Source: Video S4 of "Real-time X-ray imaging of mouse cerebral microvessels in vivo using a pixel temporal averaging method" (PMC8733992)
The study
The authors film iodine contrast agent passing through brain vessels of live, anaesthetised adult male ICR mice with synchrotron X-rays (33.2 keV), and test pixel temporal averaging (PTA), which averages each pixel over a time window chosen from the period of tissue movement, against conventional temporal subtraction.

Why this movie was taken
It belongs to the low-dose test. An aluminium filter cut the incident X-ray flux to less than a quarter, with exposure kept at 33 ms (30 frames/s at acquisition). Iodine agent (180 µL) was injected into the internal carotid artery, synchronised with the detector. This is the PTA-processed version; Video S3 is the conventional one. The matching still used a 19-frame window. Single greyscale panel, no fluorescent marker; iodine absorbs X-rays. No clock or scale bar is visible in the frames supplied; detector pixel 6.5 µm, but the movie's scale and playback timing are not stated. The file was identified from its number and the text.

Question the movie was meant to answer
With reduced X-ray flux and PTA processing, what can be seen of the brain vessels, background movement and noise during perfusion?

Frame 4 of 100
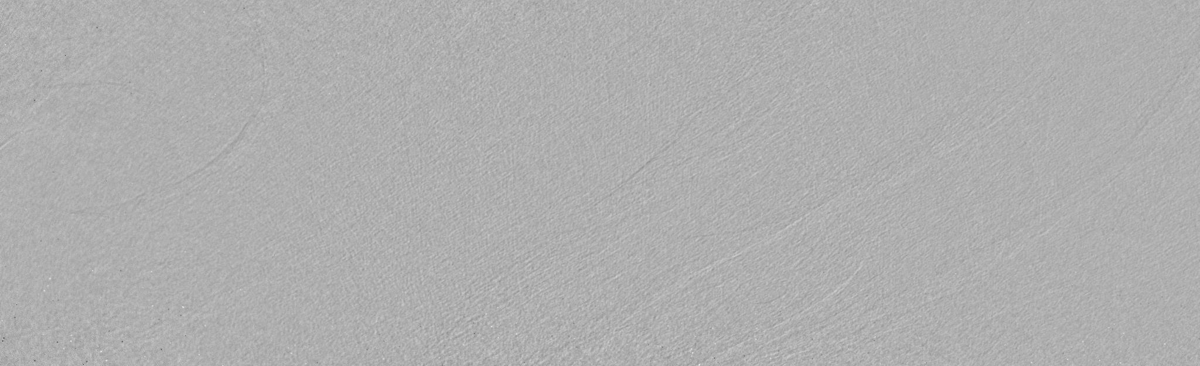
The mouse brain's blood supply is being filmed just before any iodine can be seen in it. The internal carotid artery feeds the middle and anterior cerebral arteries, which branch into pial and penetrating arterioles, then capillaries, and drain through veins to the dural sinuses. Blood normally crosses this circuit within seconds, driven by arterial pressure, while arteriolar smooth muscle sets how much each territory receives. Blood and brain absorb X-rays almost equally, so vessels stay hidden until the injected agent fills them; at 33.2 keV, just above iodine's K-edge, their lumens should then darken. An intact blood–brain barrier largely keeps such agents in the plasma, so the darkening would trace lumens and the order in which they fill. The injection also adds its own pressure and volume, so filling may not match undisturbed flow.

At this moment no branching, tapering dark tree stands out from the nearly uniform background, so detectable contrast has not reached the vessels in view. The faint curved line and the oblique streaks, many paired light and dark, are probably edges of skull, skin or fur displaced slightly by breathing or heartbeat and incompletely cancelled by processing. Blood is presumably flowing, but this frame cannot show it.

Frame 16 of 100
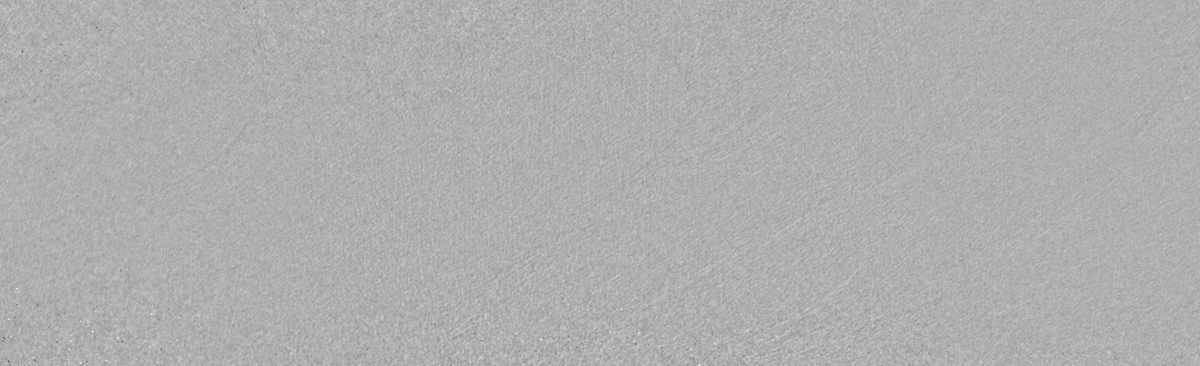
The cerebral vessels still carry no detectable iodine: no branching lumen darkens anywhere, so the bolus has either not arrived or is too dilute to rise above the low-flux noise.

What changes is how well tissue movement cancels. The curved line and oblique streaks fade in place to about half their strength by frame 12–13, then return slightly. A filling artery would darken progressively and extend into its branches, so this supports displaced tissue edges rather than vessels. In the conventionally processed version of this recording, the head tissues repeat the same movement every 21 frames without settling. The 19-frame averaging window therefore covers nearly one cycle, about 0.7 s if the frames follow each other at the 33 ms exposure. That is much longer than a heartbeat, usually 0.1–0.2 s in a mouse, so breathing is the likely driver. The fading here mostly reflects the average growing to span a whole breath after the recording starts, because the earliest frames can draw on only about half a window. The quieter background should make later arterial filling easier to recognise.

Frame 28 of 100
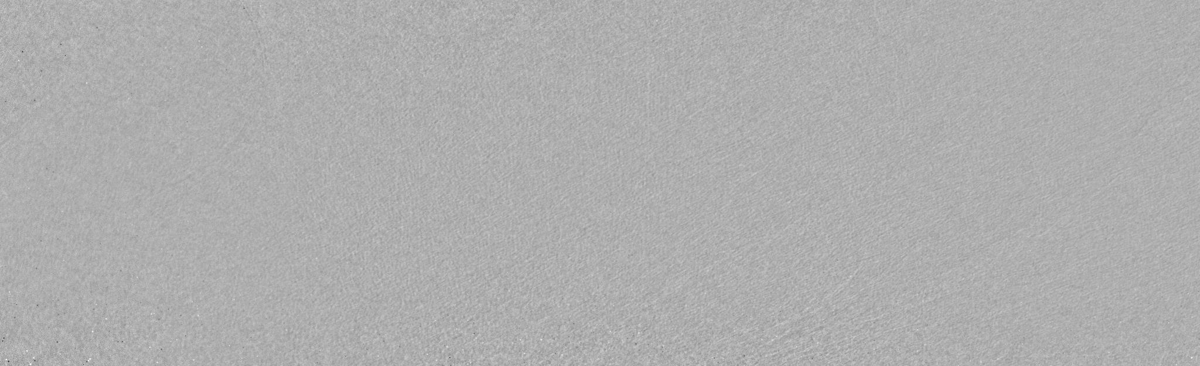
The brain's vessels still hold no detectable iodine. No lumen darkens or extends into branches, so the arterial phase has not visibly begun, and nothing can yet be said about flow or vessel calibre.

The head tissues leave only a weak residue of their movement. The curved edge holds nearly steady through most of the interval and then fades to about two-thirds of its strength by the end, without a second full cycle of its own. This is expected when each image averages nearly a whole breath: the tissues keep moving in the conventional version, with a return to the same position every 21 frames, but most of that movement cancels here. At about 0.7 s per cycle, or near 86 per minute if frames are 33 ms apart, this is a plausible breathing rate for an anaesthetised mouse. The oblique streaks near the lower border weaken less than the curved edge, so the tissues do not all cancel equally; skin, muscle and skull probably move by different amounts, or their edges lie at different angles to the motion.

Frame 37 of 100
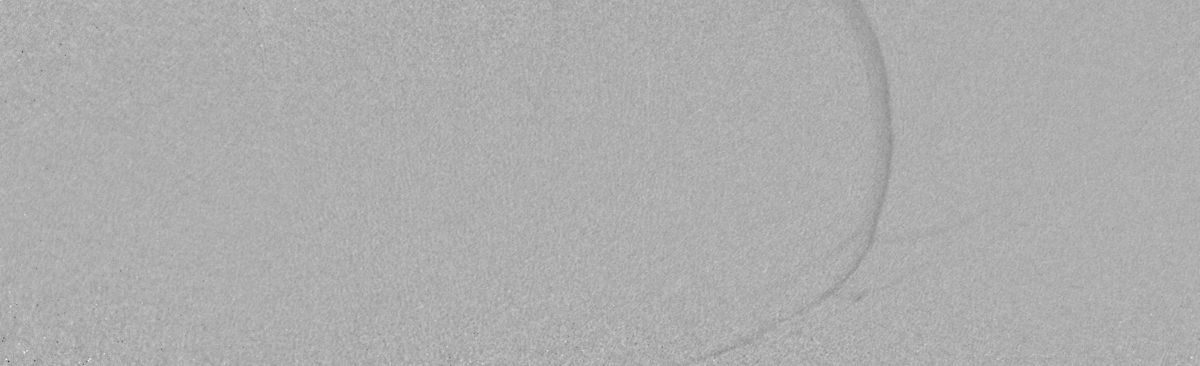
The iodine bolus has now reached a cerebral artery, which starts the visible arterial phase. Its broad upper segment becomes detectable first, at about frame 33. Contrast then strengthens and can be followed around the bend into a narrower continuation, and fine side branches join near the bend by the end. Unlike the earlier tissue edges, this lumen darkens progressively, tapers and branches, as expected of a filling arterial tree. It is probably a major trunk supplied by the internal carotid, but this view cannot identify it as the middle or anterior cerebral artery.

The slow darkening is mostly produced by averaging over about 19 frames. In the conventional version the same trunk stays undetectable until about frame 41 and then gains more than half of its final contrast in roughly four frames, about 0.13 s, so the real front is abrupt and the first shading here appears early. The whole trunk fills nearly together; its broad upper part is probably seen first because it holds more iodine. The outer side of the bend is darker, perhaps because of incomplete mixing or an overlapping vessel. No small-vessel network or draining vein is distinguishable, so most downstream vessels remain unfilled or below detection. The oblique tissue streaks have also faded, leaving the artery clear despite the low flux.

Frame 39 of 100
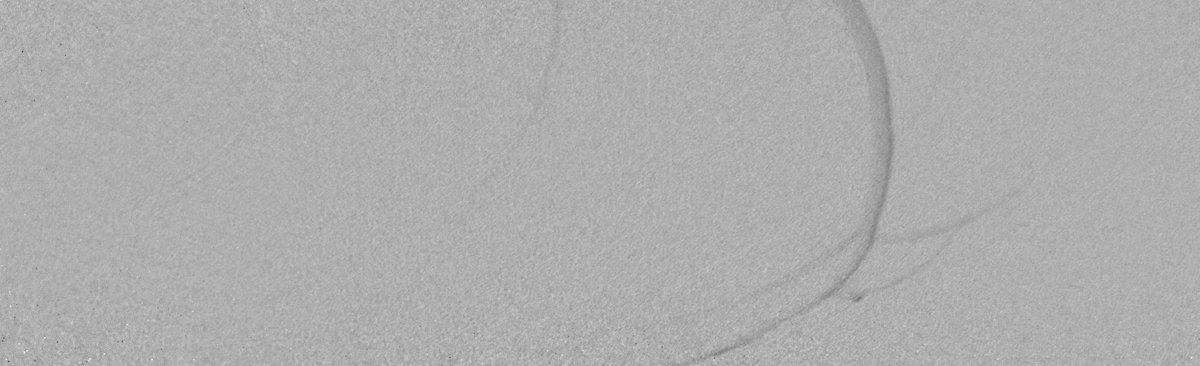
The iodine bolus is moving from the main trunk into smaller arteries, so arterial filling now covers more of the brain. The trunk darkens further, and the two fine branches on the outer side of its bend become continuous and can be followed farther out. A third faint branch runs from the bend alongside the trunk's continuation. These branches were only just detectable before, probably because a narrow lumen puts little iodine in the beam until the blood inside it is well replaced by agent.

A separate thin artery also appears far from the trunk, entering from the upper edge and fading along its length. It probably belongs to a parallel branch fed from outside the view, reached later or crossing detection later. The small dark spot at the root of the lower branch is probably a vessel segment running along the beam, where X-rays cross more iodine.

The trunk's outer side remains darker, which fits persistent streaming of poorly mixed agent better than a brief pulsation, though overlap remains possible. No capillary blush or vein is visible.

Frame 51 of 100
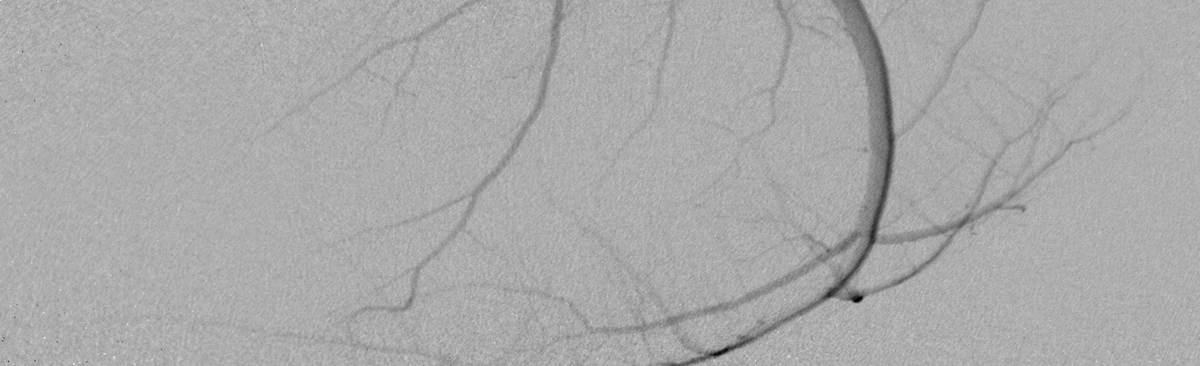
Iodine now spreads through much of the arterial tree, reaching branches too fine to detect before. In the artery far from the trunk, contrast extends away from the upper edge to its distal bend: its upper part reaches half its filling about three frames after the trunk, and the bend about seven frames later, then side branches appear. At 33 ms per frame that is about a third of a second from trunk to distal bend. Other parallel arteries become visible from the same edge, supporting supply from outside the view. Near the trunk's bend, larger branches strengthen first and fine twigs follow, partly because agent arrives there later and partly because narrow lumens need more iodine to cross detection.

The trunk darkens without measurable widening, so rising iodine, spread over time by the averaging, explains this better than dilation. Its sharp, darker outer strip persists, continues past the bend and darkens in nearly fixed proportion to the rest of the lumen. A diagonal boundary inside the lumen is also becoming visible, which makes an overlapping vessel at least as plausible as streaming of poorly mixed agent.

Between the two territories, faint arcs seem to meet, perhaps as leptomeningeal connections, although projection could make separate vessels appear joined. The finest twigs are probably small pial or penetrating arterioles. No clear capillary blush or identifiable draining vein appears, so visible filling remains arterial.

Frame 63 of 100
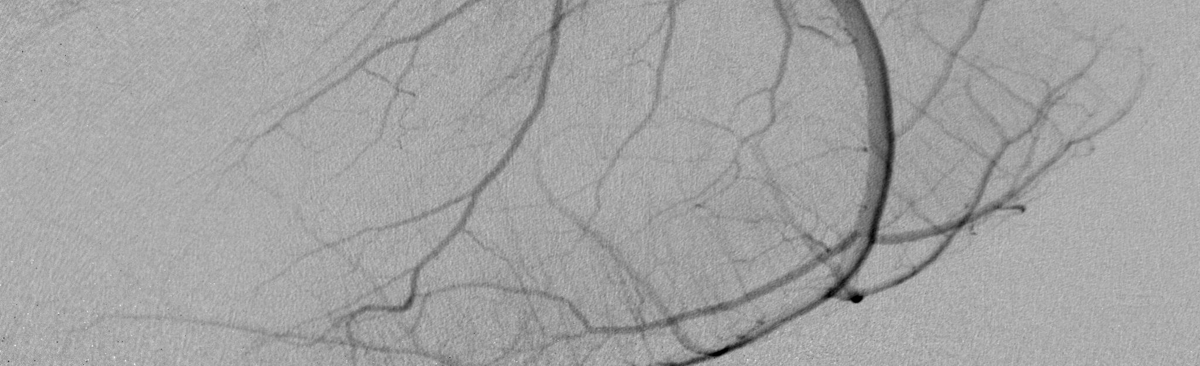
Iodine is now filling finer arterioles across the territories already reached, and a faint tissue blush is starting behind them. The trunk darkens a little more early on, then changes little, while its distal branches keep gaining contrast and reveal a mesh of twigs. Vessel calibre stays nearly constant, so this is probably continued replacement of blood by agent, with the most distal lumens filling last. The tissue inside the trunk's curve also darkens slightly and diffusely from about frame 57, relative to the area outside the brain's branches, so the first agent has probably entered unresolved arterioles and capillaries.

Between the trunk's territory and the distant artery, the arcs darken into continuous loops, strengthening the case for leptomeningeal connections, which in rodents join the ends of neighbouring cerebral arterial territories (PMC9232412). The clearest loop fills from the trunk's side toward the distant artery, over about seven frames, which suggests agent entering it from the trunk; projection could still create some joins.

The trunk's dark strip and the diagonal boundary in its lumen stay fixed, which favours an overlapping vessel over streaming. In rodents the two anterior cerebral arteries join into one azygos artery (PMC9232412), so paired trunks seen in overlap are one possibility if this is that vessel. A broad, pale vessel also strengthens between the territories; it fills after the main arteries but before most of the blush, which suggests an artery. The fine, near-parallel lines nearby may be penetrating arterioles. No venous drainage is evident.

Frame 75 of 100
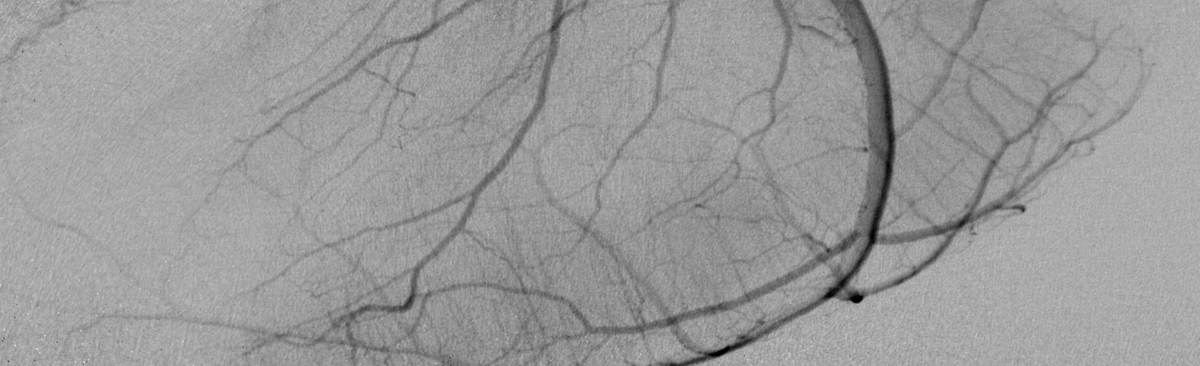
The microvascular phase, only faint before, is now well developed as iodine passes beyond the visible arterioles into vessels too small to resolve. Tissue on both sides of the trunk and around the distant artery gains a diffuse grey blush, which roughly doubles over the interval, while the area beyond the outer branches stays pale, which argues against a general brightness shift. The blush probably sums contrast in many capillaries and overlapping tiny arterioles. Leakage across the blood–brain barrier is less likely this early, and later washout would help test that.

The trunk and main branches hardly change, so arterial supply has roughly plateaued while downstream blood is still being replaced. Fine, near-parallel vessels sharpen within the blush, strengthening their reading as penetrating arterioles.

Far from the trunk, terminal twigs lengthen and a long, thin vessel emerges, while a tortuous vessel strengthens near the upper edge. A winding vessel beside the distant branches also starts to darken. All three gain contrast together with the blush rather than with the arteries. They may be late-filling distal arteries or collaterals; early veins are possible, but no converging drainage establishes a venous phase.

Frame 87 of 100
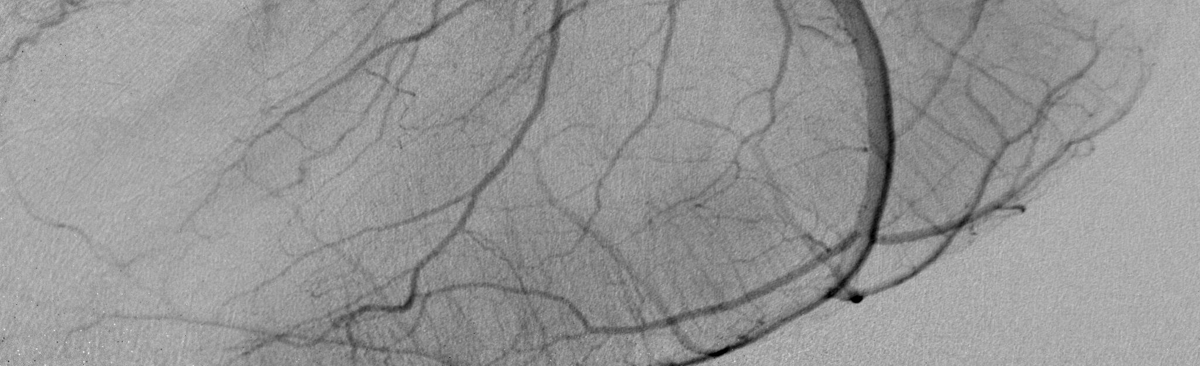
Microvascular filling continues and spreads, and the first candidates for venous outflow appear. The diffuse blush deepens by about half beside the trunk and around the distant artery, while the area beyond the outer branches stays nearly unchanged, so more small vessels are probably exchanging blood for agent. The trunk and main branches hold their darkness and calibre: inflow remains iodine-rich, with neither washout nor obvious dilation or constriction. Without washout, this interval cannot test whether any of the blush is leakage.

Within the blush, a few near-parallel vessels that were absent or very faint at the start now emerge beside the trunk's continuation and beneath the loop. They darken after the tissue around them, whereas penetrating arterioles should fill before it, so these are probably venules carrying agent out of the capillaries.

At the far edge of the distant artery's territory, the winding vessel and the long, thin vessel both darken, and each does so later toward a shared, angled junction that becomes visible by the end. Two fronts meeting there would fit an arterial collateral filled from both ends at a territorial border; two early veins joining, or overlap, remain possible. Nearby tissue stays comparatively pale, perhaps because iodine-free blood from another artery feeds it. No sinus appears, so venous drainage is probable only at the level of small venules.

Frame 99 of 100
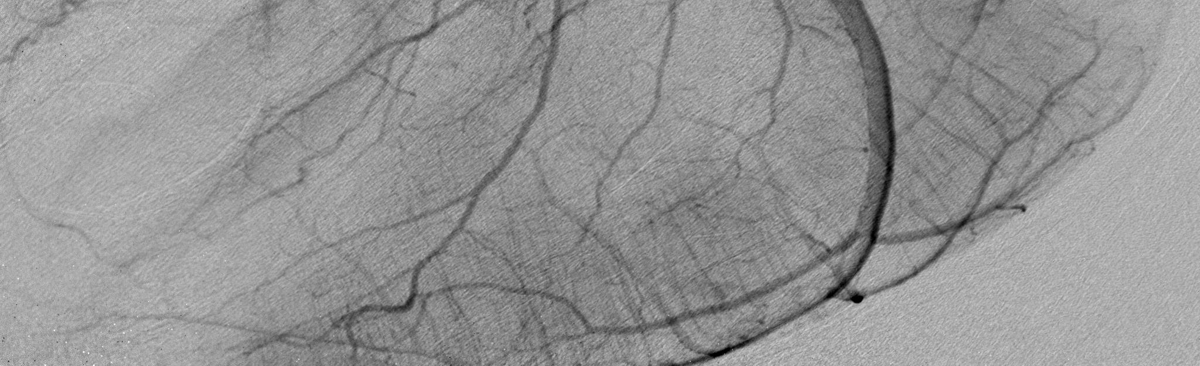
Iodine stays in both arteries and microvessels, and the late-filling vessels keep strengthening, so agent is probably moving on into venules while the arteries still carry it. The trunk and its larger branches hold their darkness within a few per cent, and their calibre does not change, so the arterial peak cannot be said to have passed. Some parallel arteries and terminal twigs stand out less, but mainly because the tissue behind them has darkened and streaks cross them.

The blush still deepens, though more slowly, and a thin rim of tissue just beyond the outer branches is among the last to darken. The near-parallel vessels beside the trunk's continuation and beneath the loop gain the most, and some broaden toward the continuation. Because they fill after the tissue around them, ascending venules are a better reading than penetrating arterioles for this late set, although without resolved flow direction or a filled sinus this stays probable. The winding vessel and the long, thin vessel now form one course through their shared junction. Leakage cannot be excluded without washout.

Late in the interval, oblique light–dark streaks return and extend beyond the vascular territory. The head tissues have not moved abnormally: in the conventional version their breathing cycle is unchanged. The averages near the end of the recording cover less than a full breath, so the movement no longer cancels.

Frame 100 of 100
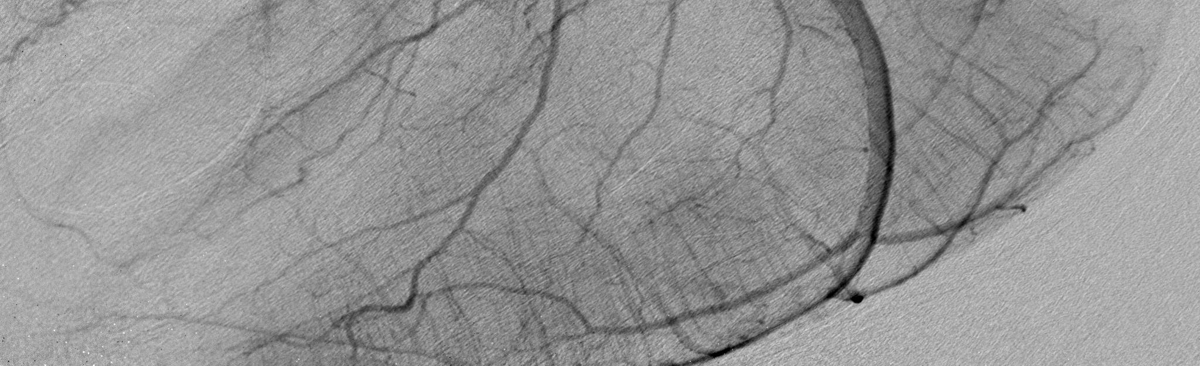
The cerebral circulation does not visibly change over this single-frame step. Iodine still fills the trunk, its branches, the diffuse microvascular blush and the late near-parallel vessels, with the same calibres and nearly the same darkness. One frame is too short to show arterial washout or further venous filling. The long, thin vessel beyond the distant artery's territory also keeps its course and faint contrast, leaving its identity as a collateral or early vein unsettled.

The oblique streaks persist around that vessel, in tissue with little blush, because this last image can average only about half a breath of the continuing breathing movement. The movie therefore ends with arteries and microvessels both still holding agent, with probable venules filling but no washout and no visible sinus. It shows arterial and probable capillary filling at reduced flux, but cannot establish complete transit time or exclude leakage across the blood–brain barrier.

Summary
The mouse brain receives blood through branching cerebral arteries that feed arterioles and capillaries. Arterial pressure drives the flow, and iodine reveals a lumen once agent replaces enough blood along the X-ray path. The averaging window recovered by comparison with Video S3 is 19–20 movie frames, matching the stated 19, so frames are probably 33 ms apart and the movie about 3.3 s long.

Until about frame 32 no vessel held detectable iodine, and only tissue edges changed. A major artery, probably supplied by the internal carotid, appears from frame 33; the true front, in Video S3, is abrupt and near 41–45, because averaging spreads it in time. By 51 its branches and several parallel arteries had filled, and by 63 finer twigs and loops. A diffuse blush began near 57 and reached half its final level at 71–73, about 0.9 s after the trunk, so agent had probably entered unresolved arterioles and capillaries. A late set of near-parallel vessels followed at about 80–84, roughly 0.3 s behind the tissue, and probably represents venules. Arteries showed no clear paling and no obvious calibre change. No sinus filled and nothing washed out, so neither full transit time nor barrier leakage can be judged, and the injection itself may have altered flow.

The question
This movie answers the question largely. At reduced flux, the arterial tree can be followed from the trunk (frame 37) through branches (51) to fine, near-parallel vessels and a blush (87, 100). Individual capillaries are not resolved.

Compared with Video S3, grain and motion together fall about five-fold in vessel-free tissue, while trunk contrast is slightly higher. Twigs, the winding vessel and the long, thin vessel, clear here at 87, are lost or barely visible there. Tissue movement, probably breathing with a 21-frame (0.7 s) cycle, is strongly reduced through the middle of the movie. It returns as streaks at frame 4 and at 97–100, where the average covers less than one cycle. The cost is timing: arrivals are spread over about 19 frames. Full-flux data would be needed to isolate the dose effect.

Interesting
1. Loops join the trunk's territory to the distant artery's (frames 51–87), and the clearest fills from the trunk's side. They could be leptomeningeal collaterals, which in rodents join neighbouring territories (PMC9232412) and would help protect tissue if one artery were blocked. Confidence is moderate, because projection can create false joins. Stereo or tomographic angiography would test the connections, and occluding one artery would test reversed filling.

2. The trunk's dark outer strip persists from frame 37 to 100 and keeps a nearly fixed ratio to the rest of the lumen. It could be an overlapping vessel, favoured by this and by its fixed diagonal boundary (51–63), or poorly mixed agent streaming along one wall. Confidence is low to moderate. A rotated view should separate overlapping vessels, while a changed injection rate should alter streaming.

3. Some vessels fill later than the tissue around them. Near-parallel vessels within the blush (80–100) are probably ascending venules. The winding and the long, thin vessel fill toward a common junction (75–93), as an arterial collateral fed from both ends or two joining veins might. Confidence is moderate for the first and low for the second. Longer recording through washout and two-photon flow direction would help.

